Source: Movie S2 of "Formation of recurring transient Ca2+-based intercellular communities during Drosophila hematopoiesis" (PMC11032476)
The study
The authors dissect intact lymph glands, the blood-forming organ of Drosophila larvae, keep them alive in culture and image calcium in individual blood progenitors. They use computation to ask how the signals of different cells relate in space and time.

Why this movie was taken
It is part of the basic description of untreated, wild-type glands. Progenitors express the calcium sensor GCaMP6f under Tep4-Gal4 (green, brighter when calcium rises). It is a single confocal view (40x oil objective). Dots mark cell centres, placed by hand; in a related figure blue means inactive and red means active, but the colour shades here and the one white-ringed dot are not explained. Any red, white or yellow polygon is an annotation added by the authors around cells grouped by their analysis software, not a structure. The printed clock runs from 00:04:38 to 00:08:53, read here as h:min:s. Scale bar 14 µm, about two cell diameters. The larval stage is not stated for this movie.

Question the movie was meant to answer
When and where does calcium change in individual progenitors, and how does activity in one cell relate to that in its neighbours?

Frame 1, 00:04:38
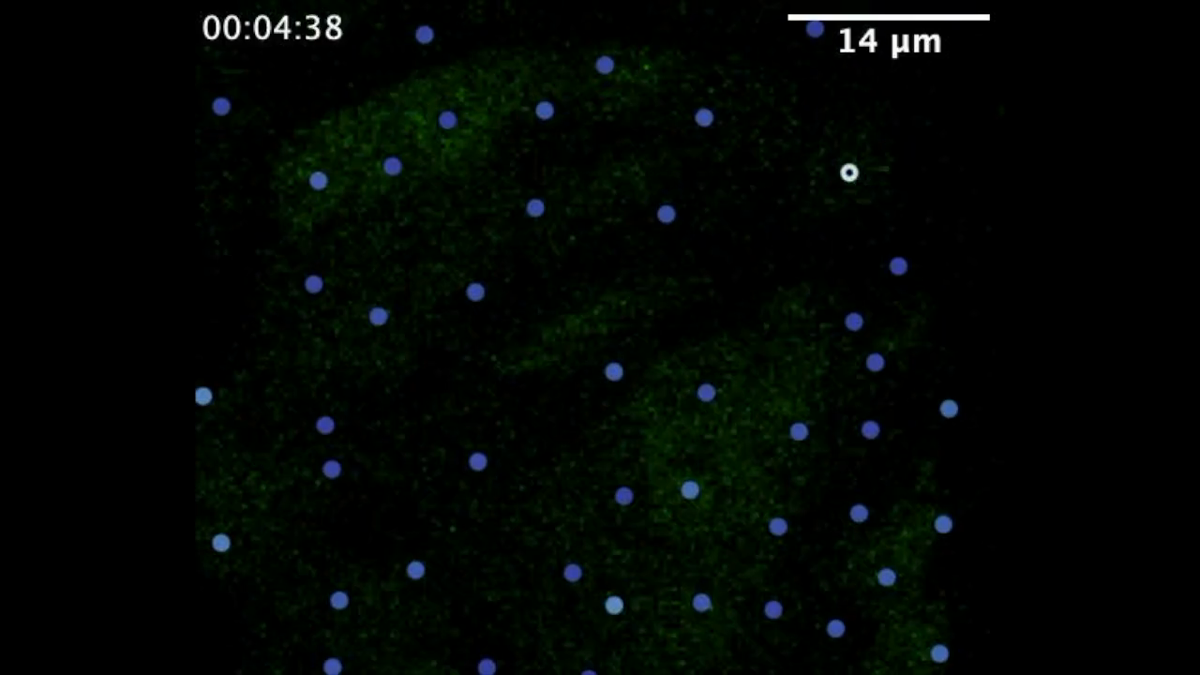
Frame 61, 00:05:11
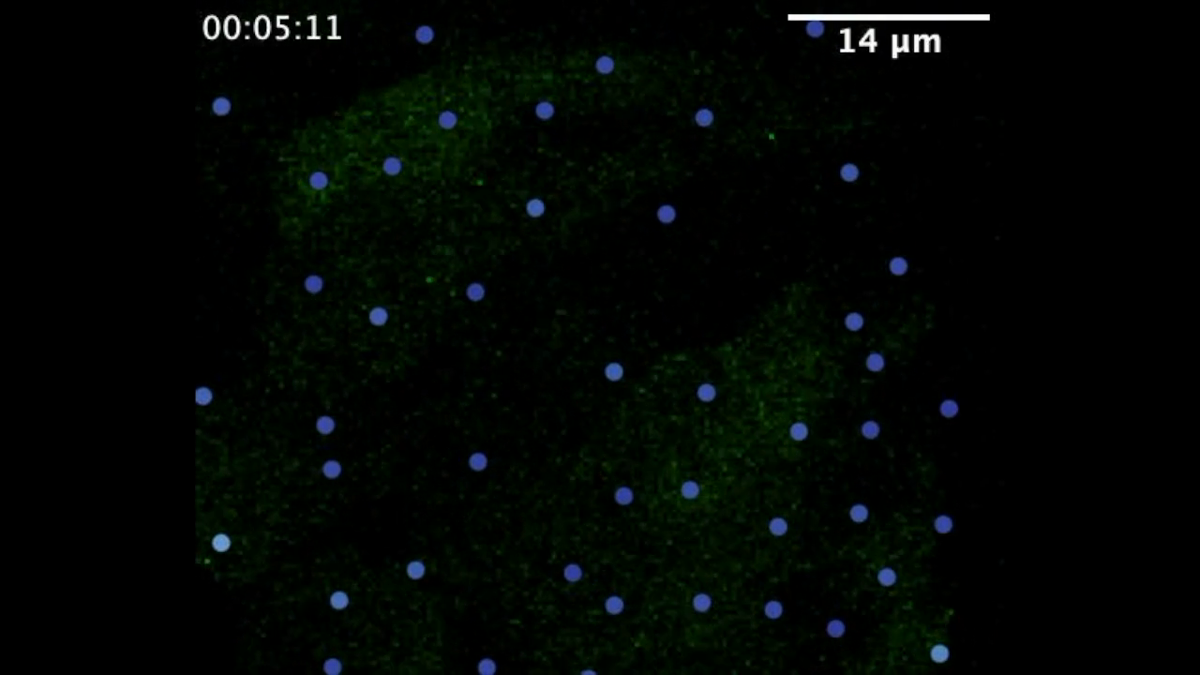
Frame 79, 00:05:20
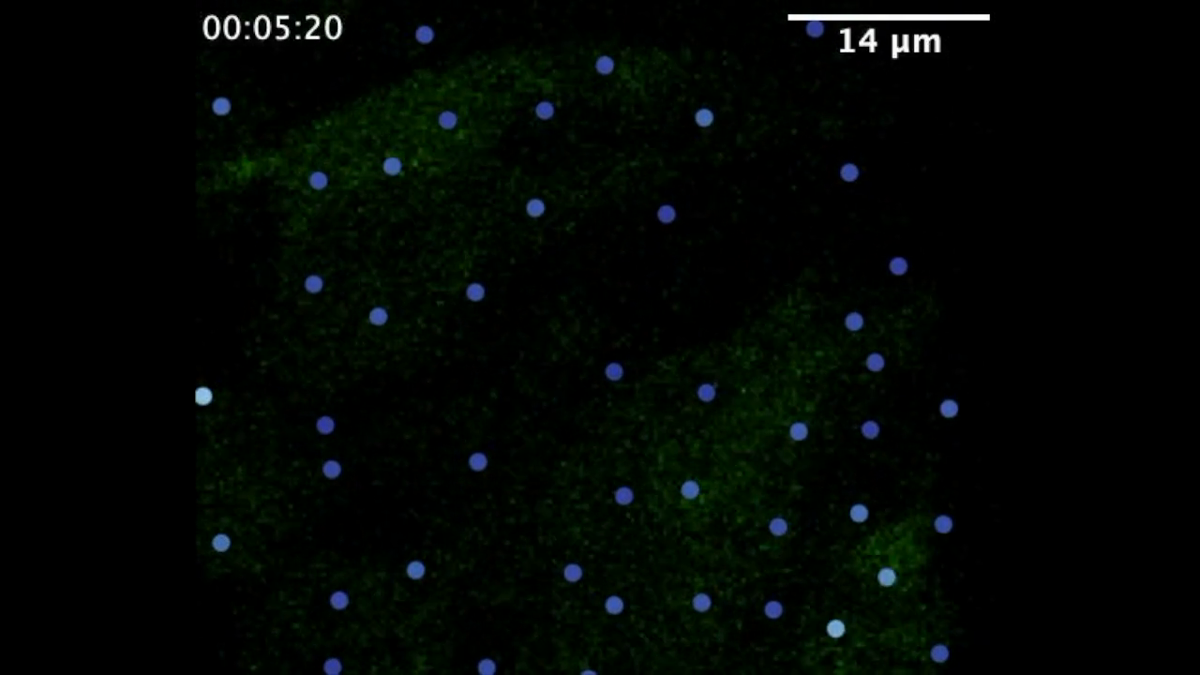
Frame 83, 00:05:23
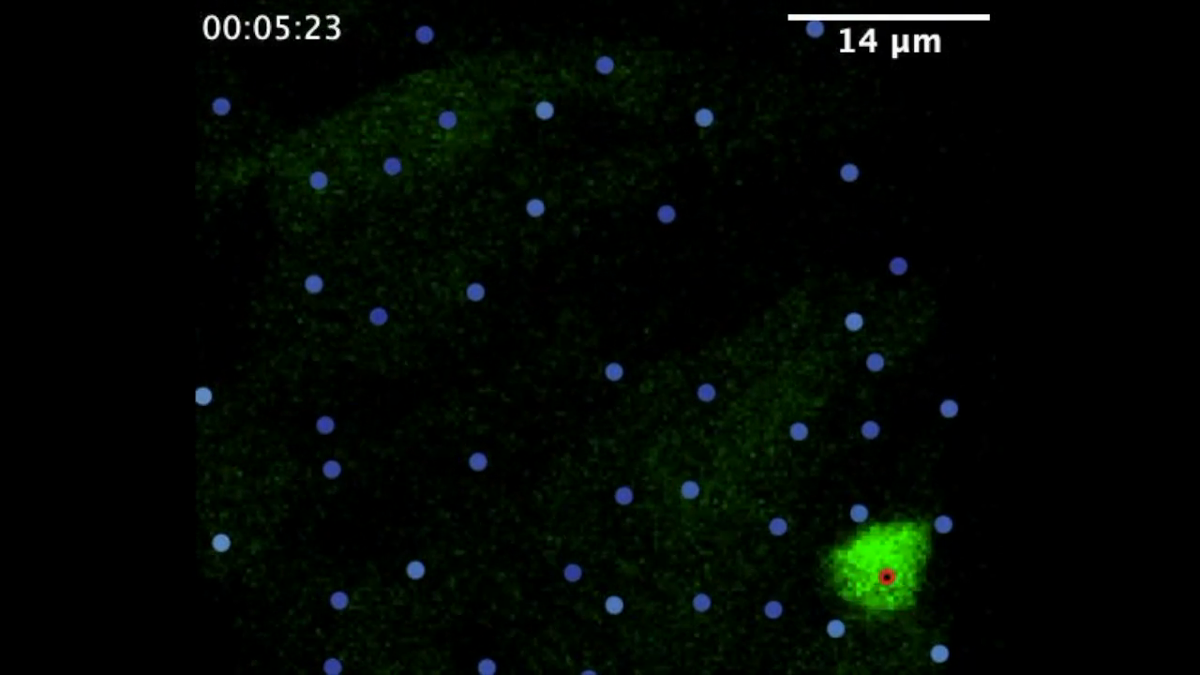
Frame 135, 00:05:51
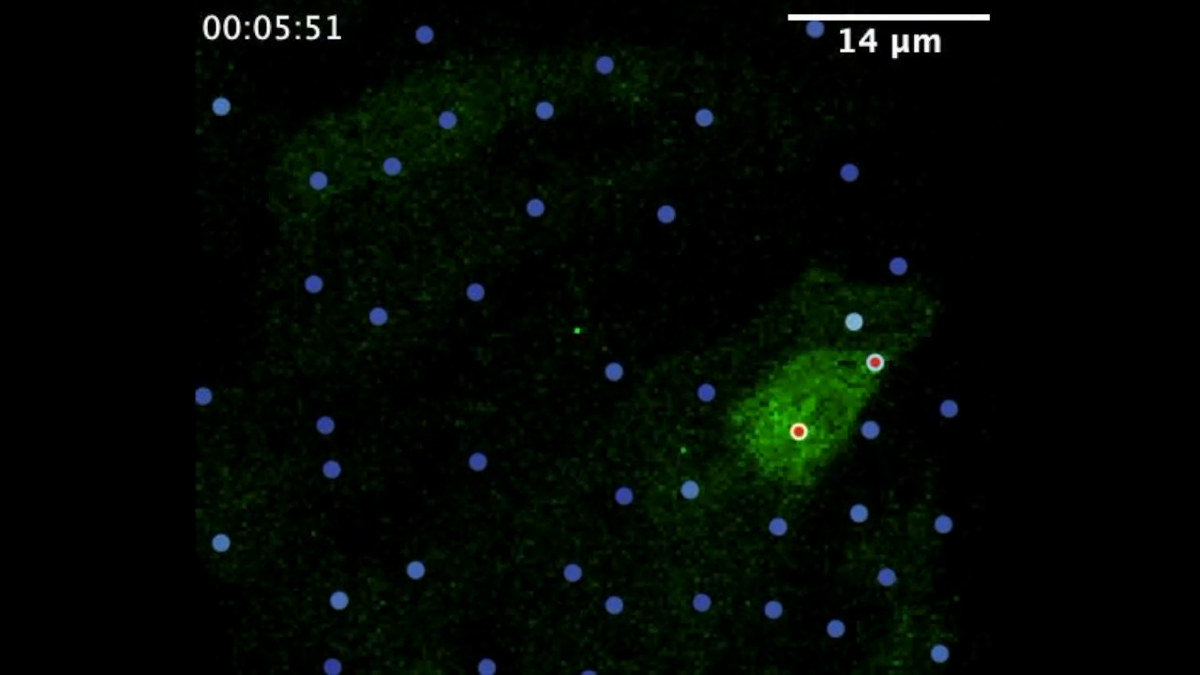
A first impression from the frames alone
Thin, elongated calcium-active profiles recur and are mostly unmarked. Seen: slender strips fade at the start, light beyond the band near 00:05:18-00:05:23, beside the deeper cluster at 00:06:35-00:06:42, and between regions at 00:08:46. Faint glow also extends beyond the band again near 00:08:16. The marked slender edge cell has a similar form. Inference: these may be flattened cells or long processes forming a largely unsampled set that could carry signals between separate marked cells. Optical sections through ordinary cells' edges are the simple alternative.

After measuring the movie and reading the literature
Thin blood-progenitor profiles light up; relay unproven
In one fly blood-forming organ, three thin cell profiles flash with calcium, two of them with no marker in the authors' cell map, but their three-dimensional shape was not imaged and nothing shows that they carry signals between other cells.

The movie cannot settle shape or signalling: it has one focal plane, no membrane label and few events. Within those limits, three thin profiles are real, and two of the three carry no dot.

Strip A lies in the dark gap between the glowing regions. It measures about 15 by 3 µm, lights at frames 1-18 and 462-475, and its two outlines overlap by 0.74. Profile B lights twice at the left margin (overlap 0.63) but is only about 5 µm long, near the edge of the field. Strip C, 11 by 3 µm, fires once, between two dots whose traces both follow it at r=0.92, so it is sampled.

Two items on the first reader's list fail. The 00:08:16 glow is a rounded profile elsewhere, and the bottom glow is cut by the border. Rounded active profiles are unmarked too, so incomplete marking is not special to thin shapes.

A plane through a round 7 µm cell cannot give an 11-15 µm profile, so A and C are not rims of such cells. I infer flattened or elongated cells. Against this, some ordinary marked profiles reach 14.6 µm, so a grazing cut through a large cell remains possible, and C was seen only once. A and C rise along their length within one scan, but scans are 2.3 s apart and A is uneven, so a single compartment is not proven. Similar profiles appear in Movie S1, not in S3, and in the paper's Fig. 2F without comment.

Relay is not supported. A marked cell within 14 µm and 15 s was active in two of five strip events: A's first, whose onset precedes the movie, and C, in a crowded cluster. It was absent in A's second and both of B's. One sequence, unmarked round cell, then marked cell (849,172), then strip A, fits a relay. Yet that marked cell fired at 292-318 with A silent, and its correlation with A is unexceptional after searching all cells (p=0.57).

The paper placed circles by hand according to activity and does not discuss thin or unmarked cells. Its appendix was read as text, not viewed as images. Long processes are known for niche cells here, but as fine filopodia. What remains is modest: in this movie the cell list misses some active profiles. The effect on the published statistics was not measured.

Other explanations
1. Grazing section of a large, long cell lying mostly out of plane: about 30%. For: long marked profiles exist; S1 strips lie beside round cells. Not excludable without z data. The strict form (rim of a round 7 µm cell) fails for A and C by length; it stays open for B.
2. Two thin cells end to end: about 7%. For: A joins a 35 µm chain at frames 462-471 and is unevenly bright. Against: same-scan rise.
3. Noise, compression or focus artefact: under 3%. Signals are 26-42 noise SD, with sharp rise and decay and stable position.
4. Conduit between marked cells (a separate question, may hold with any of 1-2 or the best reading): about 6%.
For: (a) in one sequence an unmarked round profile rises at frames 427-432, marked cell (849,172) at 441, strip A at 462, all contiguous; (b) A is already lit at frame 1, and marked cell (706,392), about 9 µm away, crosses threshold at frame 5, but A's onset precedes the movie; (c) around C, four marked cells 8.5-13.5 µm away were active within 15 s, besides the two flanking dots, but 14 dots lie in that range and the four were already active at the start of the window.
Against: a marked cell within 14 µm and 15 s was active in 2 of 5 strip events (A first, C) and in 0 of 3 others (A second, B twice). (849,172) fired at 292-318 and (706,392) at 153-157 with no response in A. A's correlation with (849,172), r=0.60, is unexceptional after searching all cells (p=0.57). The recording ends just after A's second event.

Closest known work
Nearest opened: PMC11032476 itself, whose Fig. 2F displays a thin calcium-active profile. Left as new: only the count and measurement here (three thin profiles, two unmarked, in one movie).
PMC8415499 (passages opened): niche (PSC) cells extend filopodia over 2-3 cell diameters, possibly touching progenitors. Same organ and reach; different cell type, fine processes, no calcium imaging.
PMC8363268 (passages opened): cytoneme-like niche filopodia proposed to deliver Hh to progenitors; same differences. The strips here are about 3 µm wide, broader than filopodia (established knowledge).
PMC5120881 (opened by word search): no match.
PMC7781598 (abstract in search only; calcium link through): FGF from cardiac cells controls progenitor calcium.
The authors' earlier gap-junction network paper (ref. 9) was not returned by search and not read. Eight searches found no paper on calcium-active elongated progenitors; this covers open-access titles and abstracts only.

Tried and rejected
Automatic onset count (19 slender events, 11 without a dot; 35 others, 10 without): discarded because many slender entries are fragments of saturated cells, some with interiors masked as overlay. The uncorrected shift test of A against (849,172), p=0, was rejected because that cell was the best match; corrected p=0.57. Double sampling of C by two dots: r=0.83 overall, reached by 0.1% of 861 pairs, 0.34 outside the event; one dot also has activity of its own, and my 1.5 µm discs are not the authors' circles, so this is a hint only. In S1 the hits near (721,633) are the time stamp. My first draft said that no marked cell became active after a strip; (706,392) at frame 5 contradicts that and the statement is withdrawn.

